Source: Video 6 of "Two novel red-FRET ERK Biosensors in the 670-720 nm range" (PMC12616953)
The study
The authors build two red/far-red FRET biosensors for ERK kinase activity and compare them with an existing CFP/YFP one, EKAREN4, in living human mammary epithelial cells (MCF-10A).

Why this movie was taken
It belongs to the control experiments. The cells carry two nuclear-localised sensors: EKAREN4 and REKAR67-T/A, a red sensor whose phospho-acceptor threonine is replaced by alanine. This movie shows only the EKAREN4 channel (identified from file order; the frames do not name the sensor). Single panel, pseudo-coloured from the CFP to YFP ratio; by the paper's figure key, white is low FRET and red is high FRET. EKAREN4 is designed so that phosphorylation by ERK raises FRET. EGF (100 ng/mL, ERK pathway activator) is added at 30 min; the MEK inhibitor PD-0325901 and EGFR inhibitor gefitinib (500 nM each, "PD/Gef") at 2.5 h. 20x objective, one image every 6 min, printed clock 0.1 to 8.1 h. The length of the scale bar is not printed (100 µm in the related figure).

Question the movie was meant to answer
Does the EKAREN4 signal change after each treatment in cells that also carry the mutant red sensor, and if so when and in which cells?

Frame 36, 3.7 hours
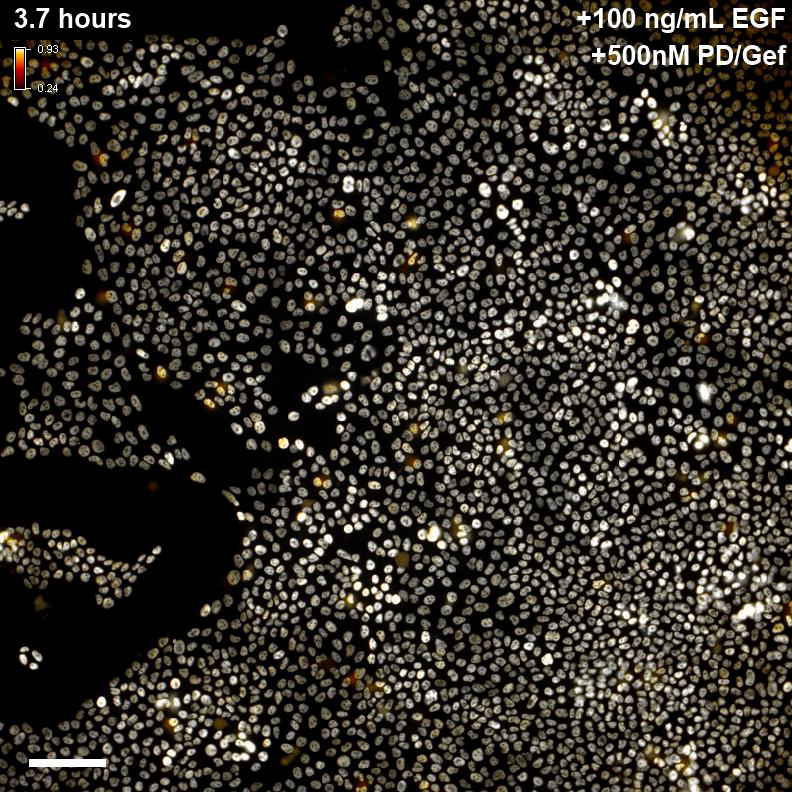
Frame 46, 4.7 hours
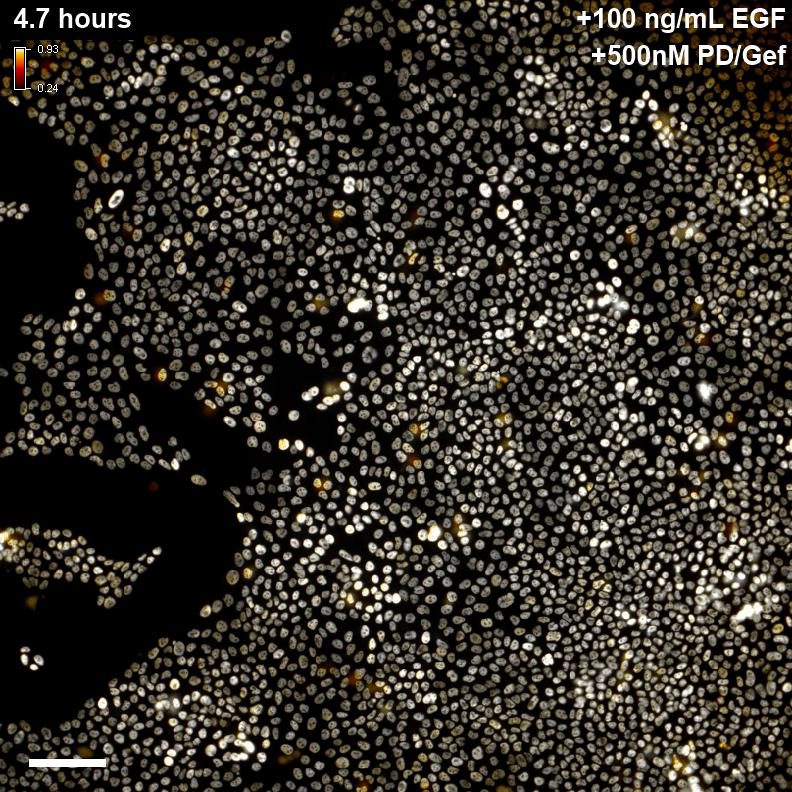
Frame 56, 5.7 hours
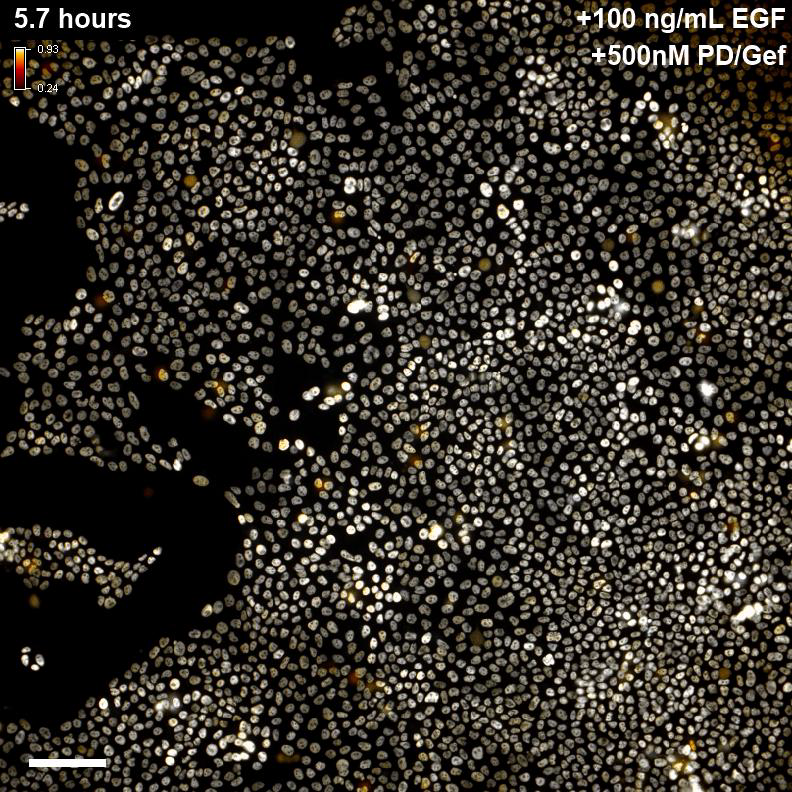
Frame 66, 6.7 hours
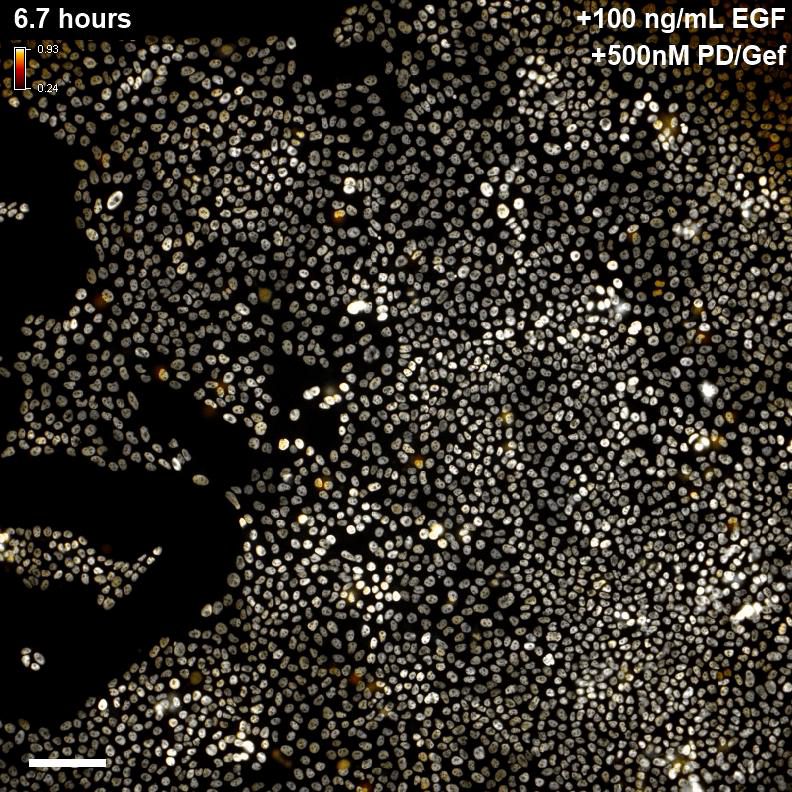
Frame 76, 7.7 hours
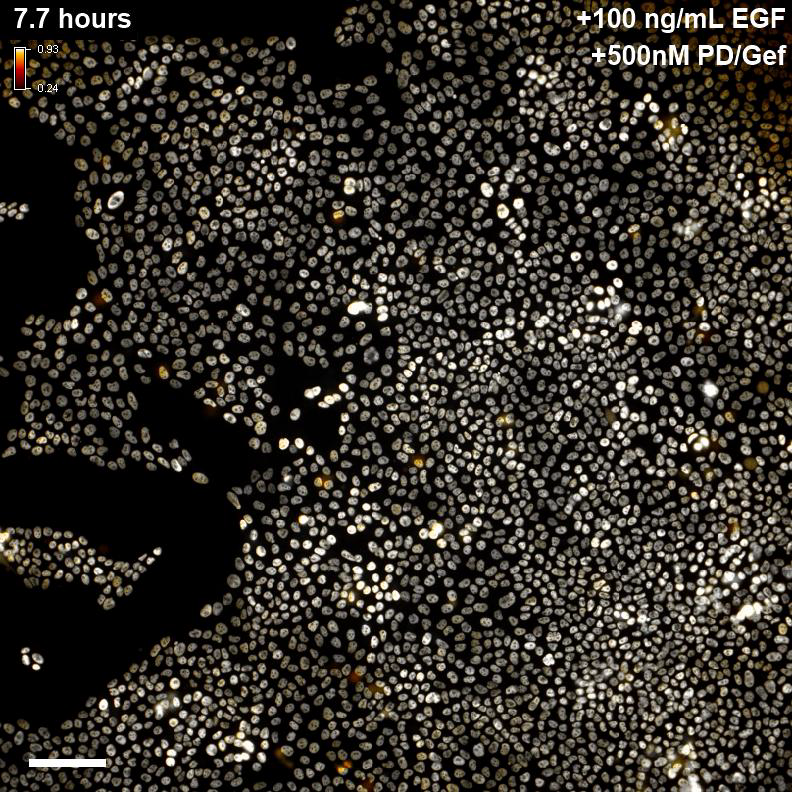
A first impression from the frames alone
A second, delayed EKAREN4 FRET rise in some newborn daughter pairs despite MEK and EGFR blockade. Seen: FRET falls to baseline as the mitotic halves separate. In some pairs it then rises again about half an hour after separation, in both sisters, and is gone in under an hour. The strongest pair exceeds its own mitotic disc (CFP/YFP near 0.76), while interphase neighbours stay silent and other new daughters show little or nothing. Established: CDK1 normally collapses at anaphase, and the EKAR-type substrate site can be phosphorylated by proline-directed kinases other than ERK. Inference: the shared, timed, all-or-little pattern suggests an inherited early-G1 state. Candidates are a brief inhibitor-resistant ERK pulse, CDK2 activity carried into daughters committed to cycle again, JNK or p38 stress signalling, or slow loss of a post-mitotic phosphatase. CDK2 commitment normally lasts longer than this pulse, which weakens that idea. In the notes' companion movie the mutant red sensor, though faint in the strongest pair, showed no matching rise; this favours phosphorylation over a change in nuclear composition.

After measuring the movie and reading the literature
Newborn cells flash an ERK sensor despite blockade
About half an hour after dividing, many pairs of sister cells (18 of 35 followed) briefly and jointly switch on an ERK sensor although the usual route to ERK has been chemically blocked, while nearly all surrounding nuclei stay off.

No movie here contains an inhibitor of p38, JNK, CDKs or ERK itself, nor an EKAREN4 with a dead phospho-site, so the enzyme behind this finding is untested. What follows is what the pixels show.

A sensor for ERK should go quiet once the pathway is blocked, and nearly every nucleus does. Newborn sister pairs are the exception. I converted colour back to displayed ratio and followed 35 divisions after drug addition in four EKAREN4 movies. As the halves separate, the ratio returns to baseline. Some 18-30 minutes later it shifts to high FRET, usually peaking 24-48 minutes after anaphase and ending by about 80. The shift exceeds 0.05 in 18/35 pairs against 0.8% of 1200 random nuclei; sisters match closely (rho 0.88). The observation is confirmed, but the response is graded, and 10/35 pairs show no shift above 0.03. The scale clips at baseline and pairs were hand-picked from a detector, so the rate is approximate.

Is it phosphorylation? The red sensors are EKAREN4 with other fluorophores. The functional one rises by more than 0.1 in 8/11 tracked daughters of Video 1, against 6/600 random nuclei; the phospho-dead one does so in 0/16 in the main movie's cells. Focus, crowding or re-import are thus unlikely main causes. Two limits: the dead sensor meets only three strong pairs, one of them dim; and red and cyan/yellow amplitudes do not correlate significantly across seven pairs, with two weak pairs also scoring in red.

The mitotic disc is separate: in three of four strong Video 1 pairs it is amber in EKAREN4 yet white in REKAR67. Leftover CDK1 is therefore a poor account, though amplitude correlates weakly with disc depth (rho 0.40).

I favour a stress MAP kinase, a slow return of nuclear phosphatase, or both; residual ERK remains possible, because daughters also rise under EGF alone. All of this is inference. Longer mitoses gave larger pulses by a partly blind hand reading (rho 0.49, p=0.003), but not by a poorer automatic reading (p=0.15); it is a lead only.

The paper neither describes nor plots the pulse: Figs 1-3, the graphical abstract and Supplementary Fig. 1 were all viewed. The nearest paper opened shows ERK returning in zebrafish daughters after mitotic erasure; new here is a transient pulse under MEK and EGFR blockade in human epithelial cells. Ponsioen 2021, the origin of EKAREN4, was not read. Decisive tests: EKAREN4-T/A, and ERK, p38, JNK or CDK inhibitors added at anaphase.

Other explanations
1) Optical or compositional artefact of small re-forming nuclei. For: compact nuclei, clipped baseline, and REKAR67 also scores in two weak, crowded or dim pairs. Against: T/A 0/16 tracks, two spectrally distinct functional sensors respond, no relation to brightness, 10/35 similarly compact pairs show no rise above 0.03. About 0.1.
2) Brief inhibitor-resistant ERK pulse. For: both ERK sensors reach EGF-like values; similar daughter rises occur before the drug under EGF (Video 2 at 777,474 and 167,620). Against: MEK and EGFR blocked, random nuclei silent. Not excluded. 0.25.
3) Residual CDK1. Against: signal is lost at anaphase and returns 18-30 min later; REKAR67 can be white in mitosis yet rise in daughters. For: amplitude correlates weakly with disc depth (rho 0.40, p=0.018). 0.05.
4) CDK2 or CDK4/6 in daughters committed to cycle. For: sister-shared and varied. Against: usually persists or climbs (established knowledge). 0.1.
5) p38/JNK. For: proline-directed, stress-linked, possible trend with mitotic length. No direct test. About 0.3.
6) Post-mitotic phosphatase dip. For: transient and independent of hours in drug. No direct test. About 0.25; can combine with 2 or 5.

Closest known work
Nearest opened: PMC7615346 (passages; Wilcockson 2023, zebrafish modErk-KTR). ERK is erased just before mitosis and returns in daughters over 5-45 min with variable, sister-correlated kinetics. Same: post-mitotic timing and sister correlation. New here: a transient rise and fall in human epithelial daughters, under MEK and EGFR blockade, above silent neighbours, with a T/A control.
PMC12616953 (source, opened in passages): cites Ponsioen 2021 for CDK1-resistant EKAREN4. Ponsioen was not found by my searches and not read; it could hold a related remark.
PMC12706509 (opened by search words): EKAREN5-gl; only a reference-list hit.
Search listings only, not opened: PMC6706241 (CDK1 active in anaphase; differs because this signal returns after anaphase); PMC12316910 (prolonged mitosis and p53 G1 arrest; related to mitotic length only); PMC7723811 (MAPK substrate shared by ERK, JNK and p38; precedent for cross-reactivity).

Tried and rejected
Brightness (rho -0.01) and hours in drug (rho 0.18, n.s.) as causes: no relation. All-or-little pattern: rejected, amplitudes are graded. Daughter rise exceeding its mitotic disc: true of some pairs only; in many weaker pairs the disc is deeper. Pair-by-pair agreement of EKAREN4 and REKAR67 amplitude: not significant (rho 0.5, p=0.25, n=7; T/A rho -0.08, n=8). Mitotic length: automatic timing gave no significant relation but visibly misread some rows; hand reading was significant but I had already seen the pairs, so it was only partly blind. Pre-drug search by low ratio mostly returned interphase ERK pulses, with a few clear daughter pairs. Repeated or spliced frames: frame differences jump at EGF, at the drug, and briefly at frames 52-54; no repeats, and pulses occur at many other times.

